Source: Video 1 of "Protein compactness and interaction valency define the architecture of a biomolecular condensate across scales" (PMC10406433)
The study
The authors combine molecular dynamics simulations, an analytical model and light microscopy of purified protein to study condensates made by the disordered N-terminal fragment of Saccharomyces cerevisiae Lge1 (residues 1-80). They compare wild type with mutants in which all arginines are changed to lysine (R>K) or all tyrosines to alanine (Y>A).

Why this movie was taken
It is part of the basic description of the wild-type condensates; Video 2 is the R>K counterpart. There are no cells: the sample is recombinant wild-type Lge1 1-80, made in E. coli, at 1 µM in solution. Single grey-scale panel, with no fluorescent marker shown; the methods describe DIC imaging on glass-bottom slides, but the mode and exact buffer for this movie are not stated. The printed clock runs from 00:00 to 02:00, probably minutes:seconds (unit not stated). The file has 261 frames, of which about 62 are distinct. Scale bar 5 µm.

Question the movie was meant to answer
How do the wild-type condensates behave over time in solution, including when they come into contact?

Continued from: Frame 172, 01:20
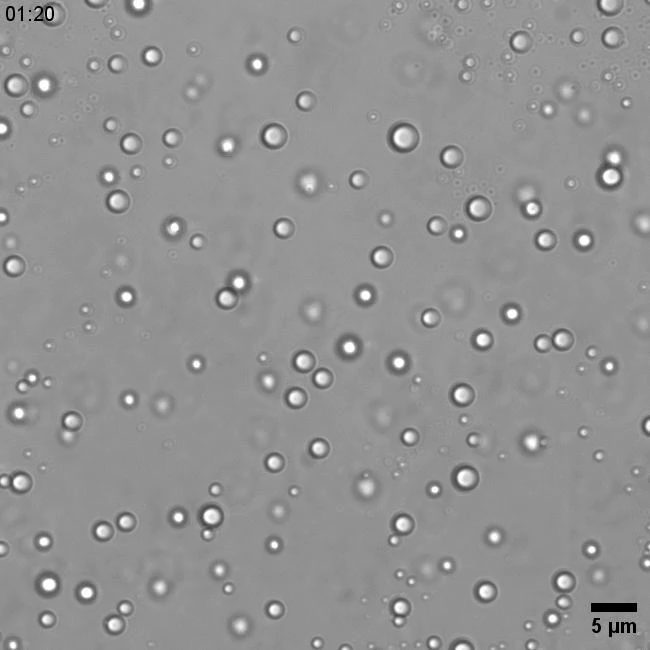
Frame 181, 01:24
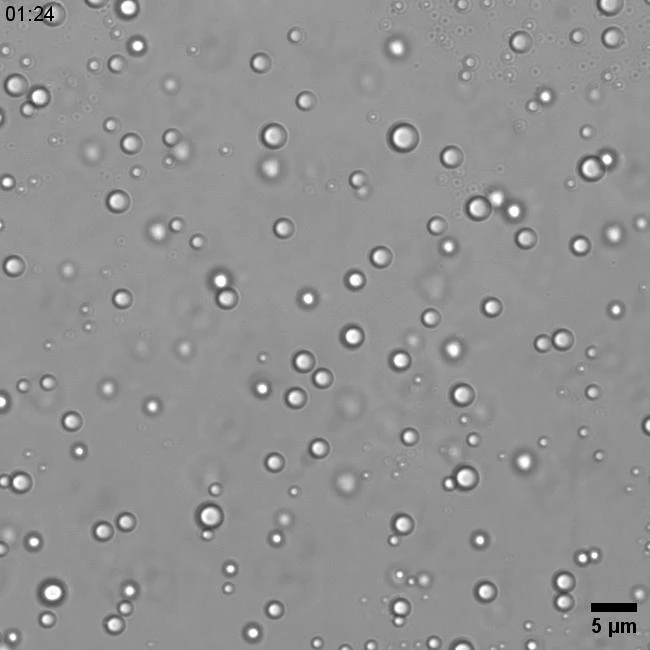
Wild-type Lge1 1-80 droplets fuse several times. Below and left of centre, a suspended droplet disappears into its larger neighbour by 01:22, leaving a round droplet about 3 µm across. At the lower left, two mobile droplets approach each other, and by 01:24 a larger, still blurred one replaces them. Like earlier drifting products, it suggests that fusion does not require firm attachment to the glass.

Two small resting droplets, at the left and bottom right, enlarge in place by 01:22 as adjacent mobile droplets vanish, so they probably captured them. Surface tension again completes rounding within about two seconds, consistent with rapid sticker exchange.

The droplet covering its small neighbour left of centre at 01:20 was stacking, since both reappear separately. A two-lobed overlap below them also parts. Toward the upper right, a touching pair shifts together and rotates without merging; the persistent close pair at right also remains separate. Proximity can thus far outlast the time fusion needs, suggesting that breaching any solution film, not internal flow, is the slow step.

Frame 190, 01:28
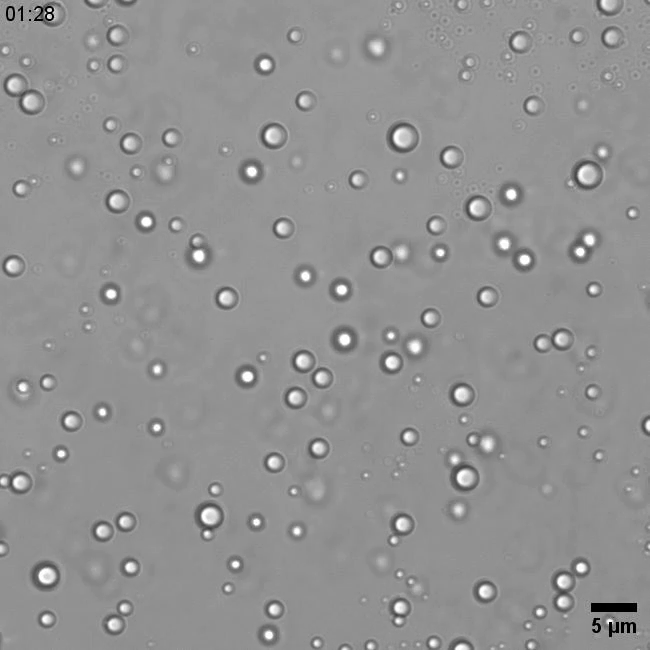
Wild-type Lge1 1-80 droplets fuse in another burst, and anchored specks again act as capture sites. At the upper left, by 01:26 a mobile droplet and the small one below it become a round droplet about 2.7 µm across, which then rests against its large neighbour without fusing. Toward the upper right, a mobile droplet merges at its small partner's position. Near the top left and the left edge, others sharpen exactly over tiny stationary ones.

Near the bottom right, a touching pair becomes one droplet that drifts on, and the lower-left product of the last interval, now round, moves about 2 µm. Fusion thus clearly occurs without firm anchoring. The pair that rotated without merging at 01:24 has probably fused too: the large droplet is bigger, although a small one still hovers nearby.

Other overlaps part: two droplets at right overlap at 01:26 and separate by 01:28. The persistent close pair stays unfused, consistent with contact formation, not sticker-driven flow, being limiting.

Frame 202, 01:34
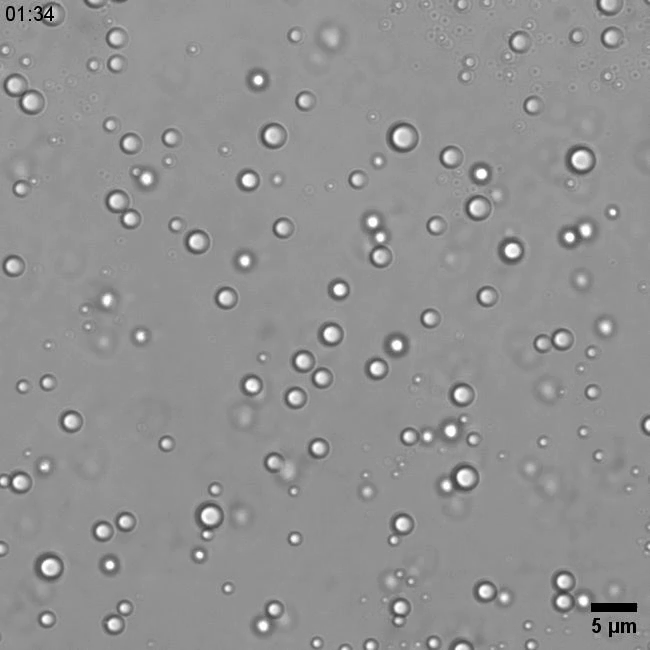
Wild-type Lge1 1-80 droplets now show fusion at the neck stage. Right of centre, two droplets about 3 µm apart at 01:28 form a dumbbell joined by a waist at 01:30, and one round droplet, roughly 2.5 µm across, by 01:32. Surface tension thus fills the neck and rounds the body within about two seconds, as expected if sticker contacts exchange rapidly.

Left of centre, a mobile droplet overlaps its small resting partner from 01:30 with an irregular outline, and one round, larger droplet occupies that spot by 01:34. The delay probably reflects stacking before contact rather than slow flow. The large droplet toward the upper right shows only blurred neighbours at 01:32 and none by 01:34, but it has not measurably grown, so its hovering partner more likely drifted out of focus than fused. The large droplet itself moves nearly 2 µm, so it remains mobile.

Below and right of centre, a mobile droplet passes over a small resting one and both reappear. A three-droplet chain near the centre and the persistent pair at right stay unfused, again pointing to contact formation as the slow step.

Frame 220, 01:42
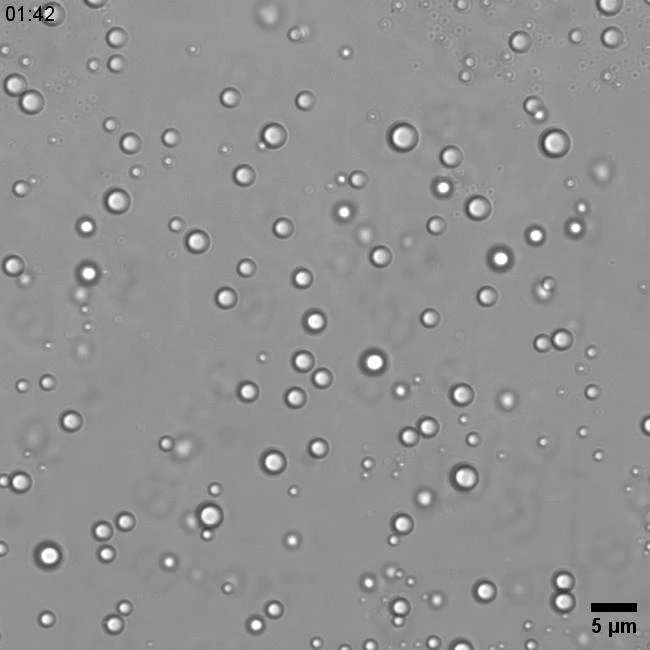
Wild-type Lge1 1-80 droplets fuse at several sites, and one central pair separates waiting from merging. The two sit side by side, at similar focus, from 01:36 to 01:40, then become one larger round droplet by 01:42. Near-contact lasted at least four seconds but fusion and rounding under two, supporting contact formation, not sticker-driven flow, as the slow step.

At left, two suspended droplets share one elongated outline at 01:36, and a single, larger droplet drifts on from 01:38, so they probably fused away from the glass. Above and left of centre, a mobile droplet reaches a larger resting one; the slightly oval body at 01:38 is round and larger by 01:40. The resting droplet's other neighbour, which had looked attached, drifts away. Below and left of centre, a resting droplet captures a suspended one after an irregular overlap at 01:36. At the bottom right, a hovering droplet disappears and its partner is wider, so it was probably absorbed.

The three-droplet chain near the centre disperses by 01:38, so no lasting sticker contacts held it. The persistent pair at right still does not fuse.

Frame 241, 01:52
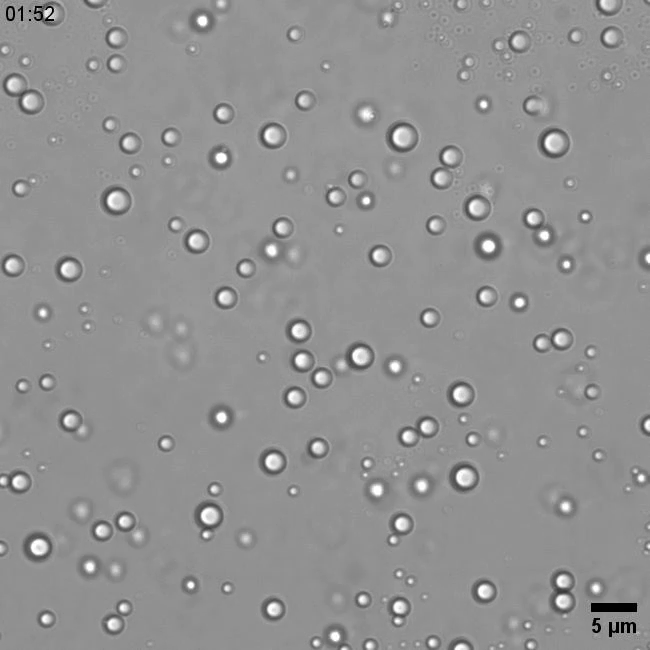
Wild-type Lge1 1-80 droplets complete two clear fusions, both at the position of a resting partner. At left, a suspended droplet drifts up to a large resting one, sits against its lower edge at 01:48 and is gone by 01:50, leaving a slightly larger round droplet just over 3 µm across. Near the bottom, a mobile droplet overlaps its neighbour through 01:46 and one round droplet, about 2.5 µm across, replaces them by 01:48, roughly as volume addition predicts. Both fit a variable wait for contact followed by rapid, surface-tension-driven rounding. A third merger is likely right of centre: a bright droplet visible over a resting one at 01:50 has vanished by 01:52.

Other meetings fail. Two overlaps toward the upper right part, so they were stacks. A droplet there settles against its resting neighbour by 01:44 and stays separate for eight seconds. Several close resting pairs also persist, so attachment to the glass can evidently hold partners close without bringing their surfaces into fusing contact.

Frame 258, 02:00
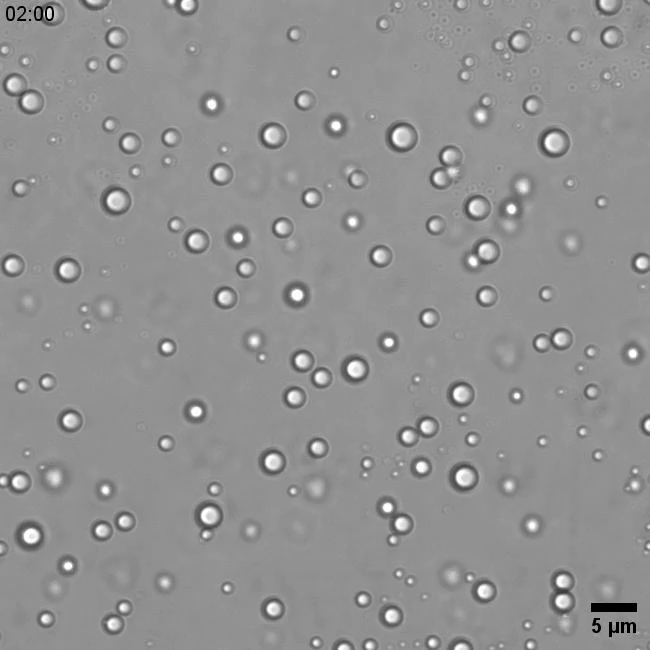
Wild-type Lge1 1-80 droplets finish the movie still liquid-like, with two probable fusions among many failed encounters. At the bottom edge, a resting droplet is larger by 01:54, when its suspended neighbour vanishes. Just right of it, a pair that had rested side by side since the first frame, nearly two minutes, is one round droplet by 01:58, displaced by over 1 µm. Waiting thus far exceeds merging and rounding, which take under two seconds, and even a pair that apparent contact has not joined for so long is still fluid enough to fuse.

One small droplet right of centre shows how proximity fails: it touches a resting droplet at 01:56, then reaches a newly settled larger one by 01:58 and moves around its edge, joining neither. A probable solution film or height difference prevents sticker contacts from bridging them. The persistent pair at right also remains.

The sharp droplet atop the central chain lifts and drifts about 4 µm, so earlier "resting" droplets were not always attached. After two minutes, many droplets remain separate, although those that fuse flow readily. Wild type alone cannot show which residues set that fluidity.

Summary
Purified Lge1 1-80 demixes into a dilute solution and dense, protein-rich droplets. Many weak, exchanging contacts between disordered chains, probably involving arginine and tyrosine, could hold the protein together while letting it flow. At 00:00 the droplets are round, mostly under about 2 µm, and many are suspended at different depths. They then diffuse and settle, and some stay on the glass, where anchored droplets capture arrivals. Fusion starts at once, with at least eight mergers by 00:14, and recurs in nearly every interval. Oval or two-lobed bodies at 00:04, 00:28, 00:42, 00:50 and 01:06 and a dumbbell at 01:30 round up within about two seconds, as surface tension would drive in a fluid. Several form between suspended droplets, so the glass is not needed. Several products match simple volume addition. Many encounters are stacking at different heights, and some close neighbours never merge. By 02:00 more droplets are in focus and large, the biggest about 3 µm, yet many remain separate. Fusion and settling therefore account for most of the visible change, without obvious growth of undisturbed droplets.

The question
Wild-type condensates behave as liquid droplets: they diffuse, settle, and can fuse and become round again within about two seconds. Suspended droplets diffuse at about 0.2 µm² per second if the clock reads minutes:seconds, reasonable for this size in a water-like buffer, which supports that reading. The clearest evidence is the oval at 00:50 that is round by 00:52, the large oval at 01:06 that is round by 01:08, and the dumbbell at 01:30 that is round by 01:32. Apparent contact does not guarantee fusion: the close pair at right stays separate from 01:06 to 02:00.

The movie answers clearly that fusion and relaxation occur, but only partly how contact leads to fusion, because height is unresolved and sampling is coarse. It cannot assign fluidity to particular residues; the R>K droplets in Video 2, at 10 µM, also fuse, so fusion alone does not separate the variants.

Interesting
1. Fusion seems limited by surfaces meeting, not by internal flow. The central pair waits at least four seconds before merging by 01:42, a bottom pair nearly two minutes before merging by 01:58, and the right-hand pair over 50 seconds without merging. A draining solution film or charge repulsion could be responsible. Simulations of other sticker-spacer polymers find that slow sticker exchange can arrest droplet fusion (PMC11788481), but the rapid rounding seen here argues against slow exchange as the general cause. Confidence is moderate, because apparent contact may hide a gap. Fast confocal stacks, optical tweezers and salt titration would test this.

2. Tiny anchored droplets become capture sites, and the product often sits where they were (00:20, 00:48, 01:20). Adhesion may pin merged droplets and bias where they grow, although some resting droplets later lift off. Confidence is moderate. Passivated glass and side-view contact angles would test it; whether cellular surfaces act similarly is unknown.

3. Small stationary droplets keep their size for two minutes: 26 resting droplets that showed no fusion step, most under 1.3 µm across, changed by an average of 0.03 µm, with no detectable shrinkage. Ripening may be slow because little protein is dissolved or exchange across the interface is slow. Confidence is high that no obvious shrinkage occurs, low about its cause. Longer imaging, dilute-phase measurements and whole-droplet FRAP would separate these.

